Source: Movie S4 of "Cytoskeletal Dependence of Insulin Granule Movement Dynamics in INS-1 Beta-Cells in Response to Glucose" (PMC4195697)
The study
The authors use live TIRF microscopy and super-resolution imaging of cultured INS-1 pancreatic beta-cells to ask how actin and microtubules near the plasma membrane contribute to insulin granule movement, before and after glucose stimulation and under cytoskeletal drugs.

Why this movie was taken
It is part of the description of microtubule dynamics. Cells express EB3-GFP (shown in grey), a microtubule plus-end protein that binds only to growing microtubule tips. Three labelled panels: left, low glucose (basal, 2.8 mM); middle, high glucose (20 mM; live imaging was done 3 to 20 min after glucose addition); right, taxol, a microtubule-stabilising drug (normally 2 µM, 30 min before imaging; glucose level in this panel not stated). TIRF imaging at 37°C shows mainly the region within about 150 nm of the cell surface. Imaged at 5 frames per second, playback stated as 10x real time; no clock or scale bar is visible. The middle and right panels are black in the last frame, possibly because those clips are shorter.

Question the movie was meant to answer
Where is EB3-GFP and how does it move in each condition, and does microtubule growth differ between them?

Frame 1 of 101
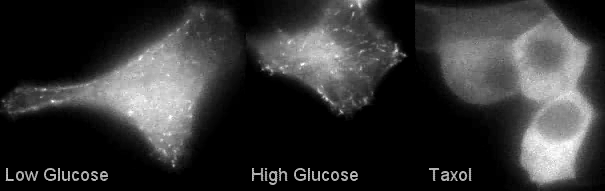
Insulin-secreting INS-1 cells keep a dynamic microtubule network that, in beta-cells generally, serves as track for motor-driven insulin granules. Microtubules lengthen by adding GTP-tubulin at their plus ends. EB3 recognises that young lattice and lets go as the GTP is hydrolysed, so EB3-GFP should mark each growing tip as a short comet over a dim pool of unbound protein. The experiment asks whether glucose, whose metabolism triggers calcium entry and granule release, alters this growth near the membrane, with taxol as the test of what happens when microtubules are stabilised.

At low glucose the cell already has many growing ends: EB3 puncta and short streaks dot the body, line its long process and gather at its tips. The high-glucose cell also has abundant comets, many elongated and concentrated at its corners, but one frame of different cells cannot show faster or more frequent growth. In taxol, EB3 is diffuse through the cytoplasm with no clear comets, as expected if few plus ends retain a GTP cap, probably because stabilised polymer has depleted free tubulin. The dimmer nuclei visible there imply deeper illumination than strict TIRF, which could hide some faint comets.

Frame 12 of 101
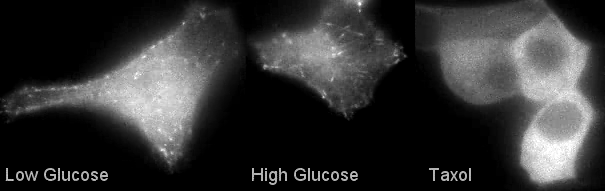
Microtubules in both untreated cells keep adding tubulin at their plus ends, and EB3 moves with them because it binds the newest lattice and is lost from the older lattice behind. In high glucose, one bright EB3 streak advances toward the left margin and then fades. Others leave the bright central region toward the opposite side, and by the end several thin comets lie along roughly radial paths. This outward movement suggests plus ends mostly point toward the periphery, probably from nucleation sites near the cell centre or Golgi.

The low-glucose cell also replaces its comets from moment to moment, along its edges, in the process and at its lower tip, so basal growth is already brisk. Fewer bright comets at the high-glucose margin now could reflect catastrophe or loss of focus, since the whole cell also dims. No difference in growth rate can yet be claimed.

EB3 in taxol stays diffuse with no moving comets, strengthening the case that plus-end growth is suppressed.

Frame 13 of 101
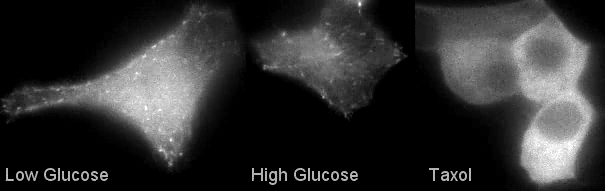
Little net growth can be followed over this single step. In high glucose, the cluster of EB3 comets near the cell centre thins to one curved streak, and several comets beyond it fade almost where they were. One may have advanced slightly outward. A tip that stops growing loses EB3 as its GTP cap hydrolyses, but separate microtubules should undergo catastrophe at different times. So many comets fading together while the cytoplasm also dims more likely reflects a change in focus or illumination than a coordinated halt in growth, which favours the focus explanation raised earlier.

By contrast, EB3 spots along the lower edge and at the corners stay in place. They may be slow or paused plus ends held at the cortex, as adapter proteins do in other cells, but one interval cannot show this.

The low-glucose cell still has puncta along its edges and process and at its lower tip, while EB3 in taxol remains diffuse, so the comparison is unchanged.

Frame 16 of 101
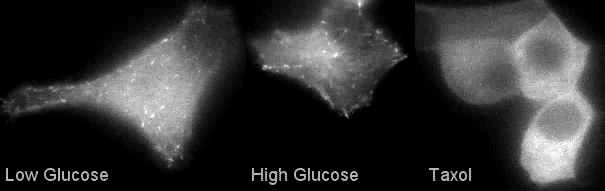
Microtubules in the high-glucose cell keep growing outward from the central region. One EB3 comet advances up and away from the centre while others edge toward the lower border. Because these directions diverge, the movement reflects plus-end growth rather than drift of the cell, and it supports the radial layout proposed earlier. A bright EB3 focus stays almost fixed at the centre and a second spot appears beside it. This could be a nucleation site or several overlapping tips.

Many comets and the cytoplasm brighten together, strengthening the view that the earlier dimming was optical. One spot near the upper left margin instead fades, so that end may have lost its GTP cap or left the focal plane. A punctum along the lower edge seems to creep toward the left corner, so not all edge comets are paused.

The low-glucose cell also renews its tips, with short bright streaks appearing above its lower tip. EB3 in taxol stays diffuse, so the contrast still lies between untreated and stabilised microtubules.

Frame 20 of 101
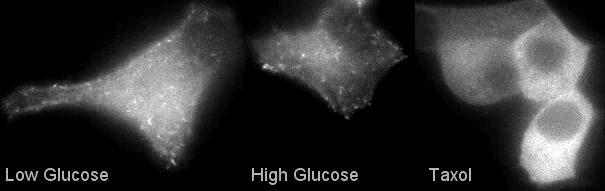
In the high-glucose cell, microtubules continue to add tubulin at plus ends directed toward the cell edge. Three EB3 comets between the centre and the lower corner each creep toward that corner on separate, nearly parallel paths. They advance in small steps, as expected of polymerising tips, and this extends the outward pattern seen earlier.

The bright central EB3 focus persists at first, then stretches, shifts slightly toward the lower edge and breaks into a faint streak. This favours overlapping growing tips over the stable nucleation site suggested earlier, although the cell also dims at the end, so part of the fading may be optical. A bright spot appears abruptly to the left of the centre, perhaps a plus end entering the illuminated layer. EB3 at the left corner stays bright through the dimming, consistent with growing ends collecting near the cortex there.

The low-glucose cell also keeps comets near its lower tip, while EB3 in taxol remains diffuse. No glucose effect on growth rate can be judged yet.

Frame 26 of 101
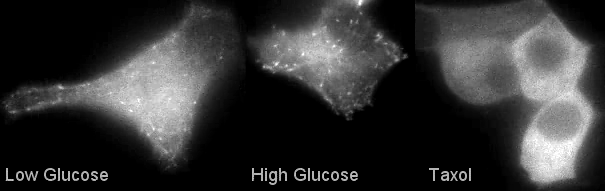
Near the edge of the high-glucose cell, some microtubules grow along the cortex rather than straight into it. A cluster of EB3 comets creeps along the lower margin toward the left corner, and a spot on the edge nearer the lower corner draws out into a streak parallel to the membrane. Plus ends probably bend when they meet the cortex and then follow it. Deeper inside, another tip advances slowly toward the lower edge, consistent with the outward pattern.

The bright spot left of the centre does not travel. Its EB3 first strengthens, then falls to little more than half its peak by the end although the cytoplasm brightens. A freely growing tip should have moved, and an inert aggregate should not lose signal as its surroundings gain it. A paused or anchored plus end that is losing its cap fits best, although loss of focus at that spot remains possible. Many other comets sharpen together at the end as the cytoplasm brightens, so this is not clear evidence of new growth.

At low glucose, the brightest comets near the lower tip fade while small ones persist. EB3 in taxol stays diffuse.

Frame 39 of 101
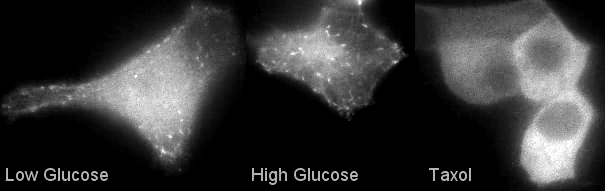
Low-glucose microtubules keep replacing their growing ends, and the lower tip shows this best. Its EB3 dims, then builds again into a tight bright cluster over the last part of the interval. The fading noted earlier was therefore not a lasting loss of growth there. Probably new plus ends arrive along the tapering body and pause or finish growing at the cortex, while older ends lose their caps.

Individual low-glucose tips can now also be followed outward. A bright EB3 spot creeps along the upper margin of the process toward its tip, and another advances along the outer edge of the dim upper part of the cell. In the hazier central body most spots last only briefly. By the end, EB3 spots line the upper edge in a row, suggesting that some ends follow the cortex here too, as in high glucose.

In the high-glucose cell, bright comets at the left corner give way to many comets spread through the body and the lower and right corners, so sites of growth shift without overall growth clearly rising. EB3 in taxol remains diffuse.

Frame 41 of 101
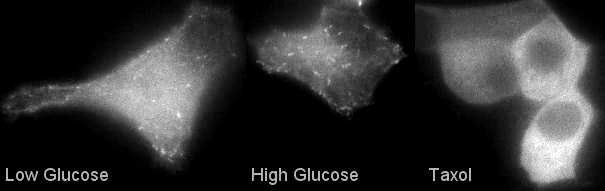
Microtubules in the high-glucose cell keep polymerising outward, and individual tips can be followed here even though the steps are small. EB3 comets on the left of the centre edge left, those on the right move right, the uppermost angle up and outward, and one below the centre slips toward the lower edge. Drift of the whole cell could not produce such divergence, so plus ends probably point outward from a central array. One comet slides along the upper right margin, again suggesting growth beside the cortex. Cytoplasm and comets dim together, so the paler streaks need not mean lost GTP caps.

At low glucose, one EB3 spot brightens in the lower body and advances slightly toward the lower tip, supporting the idea that arriving plus ends replenish the cluster there. That cluster and the row along the upper edge weaken. Basal growth therefore follows a similar outward pattern, while EB3 in taxol remains diffuse.

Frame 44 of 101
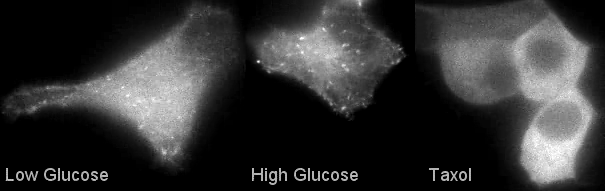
Individual microtubules in the high-glucose cell are changing state independently. One EB3 comet above and left of the centre creeps further toward the left side, continuing outward growth, whereas a comet between the centre and the lower edge fades as its neighbours and the cytoplasm brighten. That loss is hard to blame on illumination, so this end probably stopped growing and lost its GTP cap, or left the illuminated layer. Two spots sharpen left of the centre, and a patch on its right resolves into two spots, probably separate plus ends.

EB3 also brightens at the left and lower corners but barely advances, consistent with plus ends arriving at the cortex and slowing or pausing there.

At low glucose, the spot in the lower body is lost before visibly reaching the lower tip, which weakens my idea that it was feeding the cluster there. Other spots appear in the body as the tip cluster persists, so growth continues. EB3 in taxol remains diffuse.

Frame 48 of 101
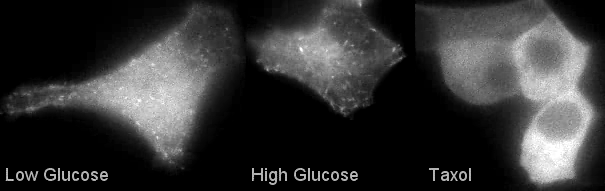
Low-glucose microtubules differ in how their ends behave. In the central body, three EB3 spots on the side nearest the process hold almost the same positions throughout. A neighbour just below them persists at first and then disappears, so that end probably lost its GTP cap or left the illuminated layer. The fixed spots could be paused or anchored plus ends, or EB3 aggregates, although growth over so short an interval might be too small to see. Not every spot here can therefore be counted as a growing microtubule. By the end, EB3 puncta are clearer along the process and in the dimmer upper part of the cell, so plus ends also occupy these outlying regions.

In high glucose, a streak left of the centre brightens while the cytoplasm dims, so this is not simply illumination. EB3 at the left corner weakens, suggesting that cortical ends there are also temporary. Thin streaks persist near the lower corner. EB3 in taxol remains diffuse, and no glucose effect on growth can be claimed.

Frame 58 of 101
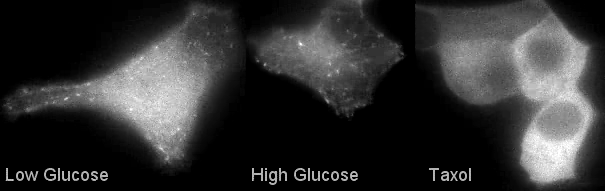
Microtubules in the high-glucose cell keep polymerising outward, and two tips can now be followed for longer. One EB3 comet right of the centre creeps steadily toward the lower edge, while another above it advances up and outward along a nearly straight path. These diverging tracks strengthen the case for outward-pointing plus ends. Late in the interval an EB3 streak slides along the lower margin toward the lower corner, again suggesting growth guided by the cortex.

The bright EB3 left of the centre first edges a short way toward the upper edge. A second spot then shows behind it, the two draw out into a streak and merge, and the merged spot edges the same way. Successive growing tips on nearly the same path explain this better than a fixed nucleating site or an inert aggregate.

At low glucose, aligned streaks build near the lower tip, then shrink to a smaller cluster. The fixed spots in the central body are no longer distinct, so permanent aggregates now seem less likely than temporarily paused ends, though focus could contribute. EB3 in taxol stays diffuse.

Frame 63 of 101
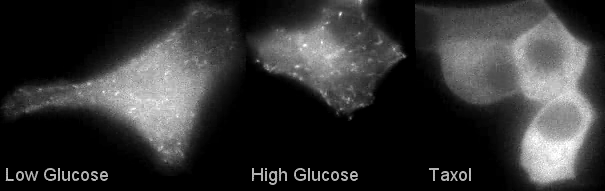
Low-glucose microtubules include plus ends that grow slowly in different directions within one small region. Near the base of the process, an EB3 spot by the lower edge stays almost in place, then stretches and edges toward the cell body, while a neighbour above it brightens and creeps slightly toward the process. These opposing shifts argue against whole-cell drift and suggest mixed plus-end directions here, so the outward layout I proposed may not hold everywhere. The steps are small, though, and paused ends remain possible. Both spots stay distinct while the cytoplasm dims, so they are not simply illumination changes. The lower-tip cluster weakens, then partly rebuilds, consistent with repeated turnover there.

In high glucose, one EB3 comet left of the centre moves on toward the upper edge and fades. A separate tip appears beside it, nearer the centre, and starts toward the left side. What looks like one stretching site is therefore at least two tips growing in different directions. Bright comets also appear near the upper edge and in the central body, but general brightening prevents reading this as more growth. EB3 in taxol remains diffuse.

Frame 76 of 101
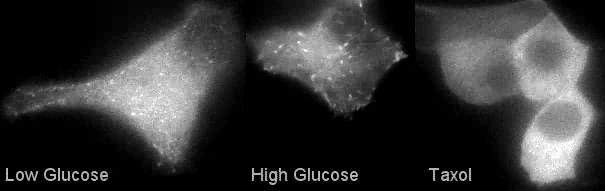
Low-glucose microtubules turn over their growing ends quickly in the cell body. A loose group of EB3 spots in its lower half sharpens, thins to a short pair, then is lost, and separate spots appear elsewhere. Because these spots shift place, they are better explained by plus ends gaining and losing GTP caps, or crossing the focal layer, than by fixed aggregates. Near the base of the process, the streak by the lower edge compacts and fades, and a bright spot later returns almost there. Successive ends may reach the same cortical site, or one paused end may regain EB3, although haze from the brightening cytoplasm could hide weak comets in between.

In high glucose, the tip left of the centre advances steadily toward the left side for most of the interval before fading, so it is a growing end. EB3 lengthens into a bright band along the lower-left margin, then breaks up, which supports temporary growth guided by the cortex. Over the same frames the right corner gains EB3 well beyond any change in the cytoplasm and is still bright at the end, so cortical sites behave independently. EB3 in taxol remains diffuse, and untreated cells still show no clear glucose difference.

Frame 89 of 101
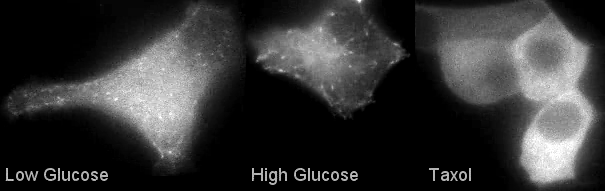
Microtubules in the high-glucose cell grow steadily outward from the central region, and this interval gives some of the clearest tracks so far. An EB3 comet on the left creeps toward the left corner, fading late. Two comets in the upper centre advance along separate, nearly parallel paths toward the upper edge, while a neighbour right of the centre moves toward the right side. Their directions diverge as their neighbours persist, so drift cannot explain them, and outward-facing plus ends remain the best reading for this cell.

Left of the centre, one bright EB3 comet moves toward the upper left and another toward the left before both are lost while nearby comets stay bright. Illumination alone is unlikely; these ends probably lost their caps or left the illuminated layer. EB3 strengthens at the left corner and spots line the lower-left margin again, then thin out.

At low glucose, EB3 at the lower tip disperses and later compacts into a bright cluster, as before. EB3 in taxol stays diffuse, still without comets.

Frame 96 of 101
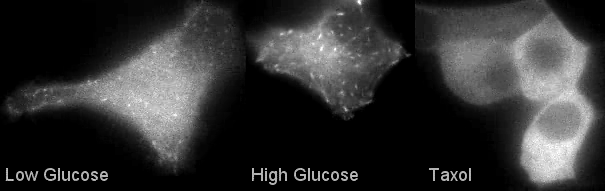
Many growing ends become distinct at once across the high-glucose cell, mainly above and around the centre. Because separate microtubules should not start growing in unison, this sudden appearance probably reflects a return to focus after the dimming just before it, not a glucose-driven burst of nucleation.

Once visible, the plus ends behave independently. Near the centre, one EB3 comet creeps toward the upper edge while its close neighbour edges toward the lower side, so plus ends face opposite ways within a small region, as expected near a central origin of the array. A bright comet to their right barely moves, probably a slow or paused end. Two spots nearer the lower margin fade while the central comets stay bright, consistent with loss of their GTP caps or exit from the illuminated layer. An EB3 streak builds at the lower corner.

At low glucose, spots turn over in the lower body. The tip cluster stays bright through most of the interval and weakens only in the last frame, too briefly to count as lost growth. EB3 in taxol remains diffuse.

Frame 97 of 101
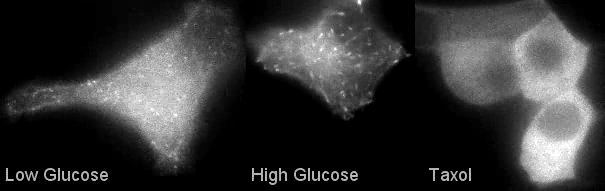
Low-glucose microtubule ends differ in fate even across this single step. In the lower body, one bright EB3 spot holds its position, consistent with a slow or paused plus end, while a bright spot nearer the base of the process is lost and the streak beside it fades, although the cell as a whole brightens. Those ends probably lost their GTP caps or left the illuminated layer, though video compression has smoothed the place where the spot was lost. A pair of spots appears between that site and the persistent spot. The gap is too large for slow polymerisation to explain easily, so they are more likely other ends than the lost tip having moved.

EB3 also sharpens along the process, at its base and at the lower tip. Such widespread simultaneous gain probably reflects focus or illumination, not a burst of growth.

High-glucose comets shift only slightly, and EB3 in taxol remains diffuse, so the comparison is unchanged.

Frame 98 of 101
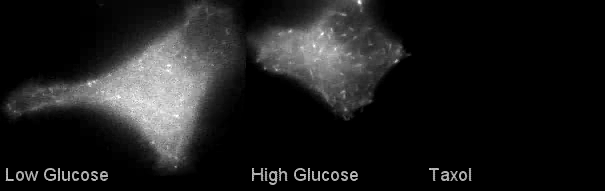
The taxol-treated cells did not lose their EB3 in this step: the whole panel goes black at once, background included, so the clip has most likely ended. Up to its last frame, EB3 stayed diffuse with no convincing comets. That fits stabilised microtubules with few GTP-capped plus ends, although the deeper illumination there could still have hidden weak ones.

Low-glucose microtubule ends continue to differ in fate. The bright EB3 spot in the lower body again holds its position, supporting a slow or paused end, and EB3 also persists at the base of the process. Bright spots become distinct higher in the central body, probably plus ends that gained EB3 or entered the illuminated layer. EB3 along the process softens, so the sharpening there in the last note was not lasting growth.

High-glucose comets keep nearly the same arrangement while the cell dims slightly, so no change in growth can be read.

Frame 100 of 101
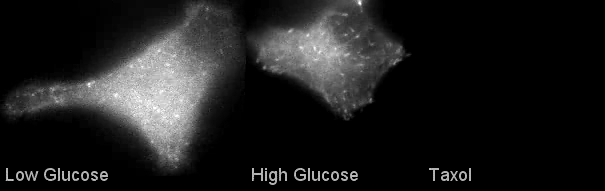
Low-glucose microtubules keep some ends at fixed sites while others come and go. EB3 in the lower body stays bright and has shifted only slightly toward the nearby lateral edge since frame 96, less than half as far as a typical moving comet in this cell would travel. That fits slow or interrupted growth better than a rigidly anchored end. At the base of the process, two EB3 spots, one on the upper margin and one nearer the body, weaken and then return at or close to their old positions. Brief disappearance there is therefore weak evidence for a lost GTP cap, and my reading of similar losses at frame 97 was too firm; focus or noise may explain them. Higher in the body, one of a close pair fades, while new spots show in the lower body as the cytoplasm brightens.

In high glucose, most comets barely shift, but one above the centre disappears while nearby comets remain, suggesting separate catastrophe or exit from the illuminated layer. These two cells still show no clear glucose effect on growth, and the ended taxol clip adds nothing.

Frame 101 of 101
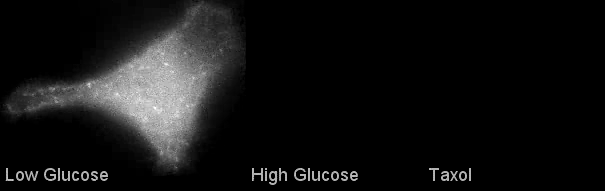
The high-glucose cell did not lose its growing ends here: comets, cytoplasm and background all vanish in one step, so its clip has ended, as the taxol clip did earlier. Its microtubules still carried many separate EB3 comets, in the body and at the corners, up to the last frame.

Low-glucose microtubules also keep EB3-bearing ends to the finish. The two spots near the base of the process hold their places, supporting slow or paused ends there. Puncta sharpen along the process and bright spots stand out in the body, but one step cannot separate new growth from focus.

Overall, plus ends turn over and move mainly outward in both untreated cells, whereas taxol leaves EB3 diffuse, consistent with few GTP-capped ends. Glucose is therefore not needed to switch growth on. Clearly travelling comets advance only about a tenth farther per frame in the high-glucose cell, a difference too small to assign to glucose with one cell per condition and no scale bar. A modest effect, or one seen only across many cells, remains possible.

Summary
Microtubules in INS-1 cells grow by adding GTP-tubulin at their plus ends. EB3-GFP binds this young lattice and is lost as GTP is hydrolysed, so it reports growth rather than the whole network. Elapsed time is uncertain: 101 frames last about 20 s only if each is one 5-per-second acquisition, so I use frame numbers.

From frame 1, both untreated cells carried many EB3 comets. In high glucose, tips crept outward on diverging paths (frames 16–20, 39–41, 63–89), and some appeared to follow the cortex (frames 20–26, 63–76). Low-glucose tips also moved mainly outward, toward the lower tip, along the process and along the edges of the dim upper part (frames 1–12, 26–39, 76–89), while spots turned over in the hazy body and EB3 at the lower tip weakened and rebuilt. Some spots held still, probably as paused ends. Widespread brightening and dimming probably reflected focus or illumination. In taxol, EB3 stayed diffuse until that clip ended by frame 98; the high-glucose clip ended by frame 101.

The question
The movie answers this partly. At low and high glucose, EB3 forms discrete puncta and comets in the body and at corners or tips, as well as in the low-glucose cell's process (frames 1, 26, 48, 96). Among moving comets, about nine in ten head away from the cell centre in high glucose and about three quarters to four fifths at low glucose, against about half expected by chance. Clearly travelling comets advance about 0.8 pixel per frame in high glucose and 0.7 at low glucose, only about a tenth apart. That assumes equal magnification and frame interval, and it comes from one cell each. In taxol, EB3 is cytoplasmic, with no convincing moving comets in any frame, consistent with suppressed plus-end growth. The movie therefore separates untreated from taxol-treated cells, but does not by itself establish a glucose effect. A review cites this study for faster growth of peripheral plus ends after glucose (PMC9305484); this pair of cells leans weakly that way.

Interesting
First, EB3 repeatedly gathers at particular corners and tips (low-glucose lower tip, frames 26–39 and 76–89; high-glucose right corner, frames 63–73). Cortical proteins may capture plus ends there: LL5β, found at insulin secretion hot spots, can anchor plus ends through CLASP2, as shown in other cells (PMC10250740). I am fairly sure of the recurrence, unsure of the cause. Imaging EB3 with LL5β or ELKS and granules, then depleting these proteins, would test it.

Second, outward growth dominates here, especially in high glucose, although the microtubule network of primary beta-cells is described as nonradial (PMC7748794). Flat INS-1 cells may be more radial, or the surface layer may differ from the depth. A minority of neighbouring tips oppose each other (low glucose near the process base, frames 58–63; high glucose near the centre, frames 89–96). Local nucleation could mix polarity, although a central origin explains the second case. Confidence is moderate for the outward bias, low for mixed polarity. Comet tracking with a Golgi marker and nocodazole washout would help.

Third, EB3 in taxol shows no visible filament decoration, although stabilised microtubules should remain. This fits loss of GTP-like lattice. Test comets of typical untreated brightness added to the taxol frames were recovered about nine times in ten, but dimmer ones only about a third of the time, so weak comets or faint filaments could still hide in the thicker glow. I am fairly sure normal comets are absent, less sure why. Tubulin co-labelling under matched TIRF, with washout, would separate these.

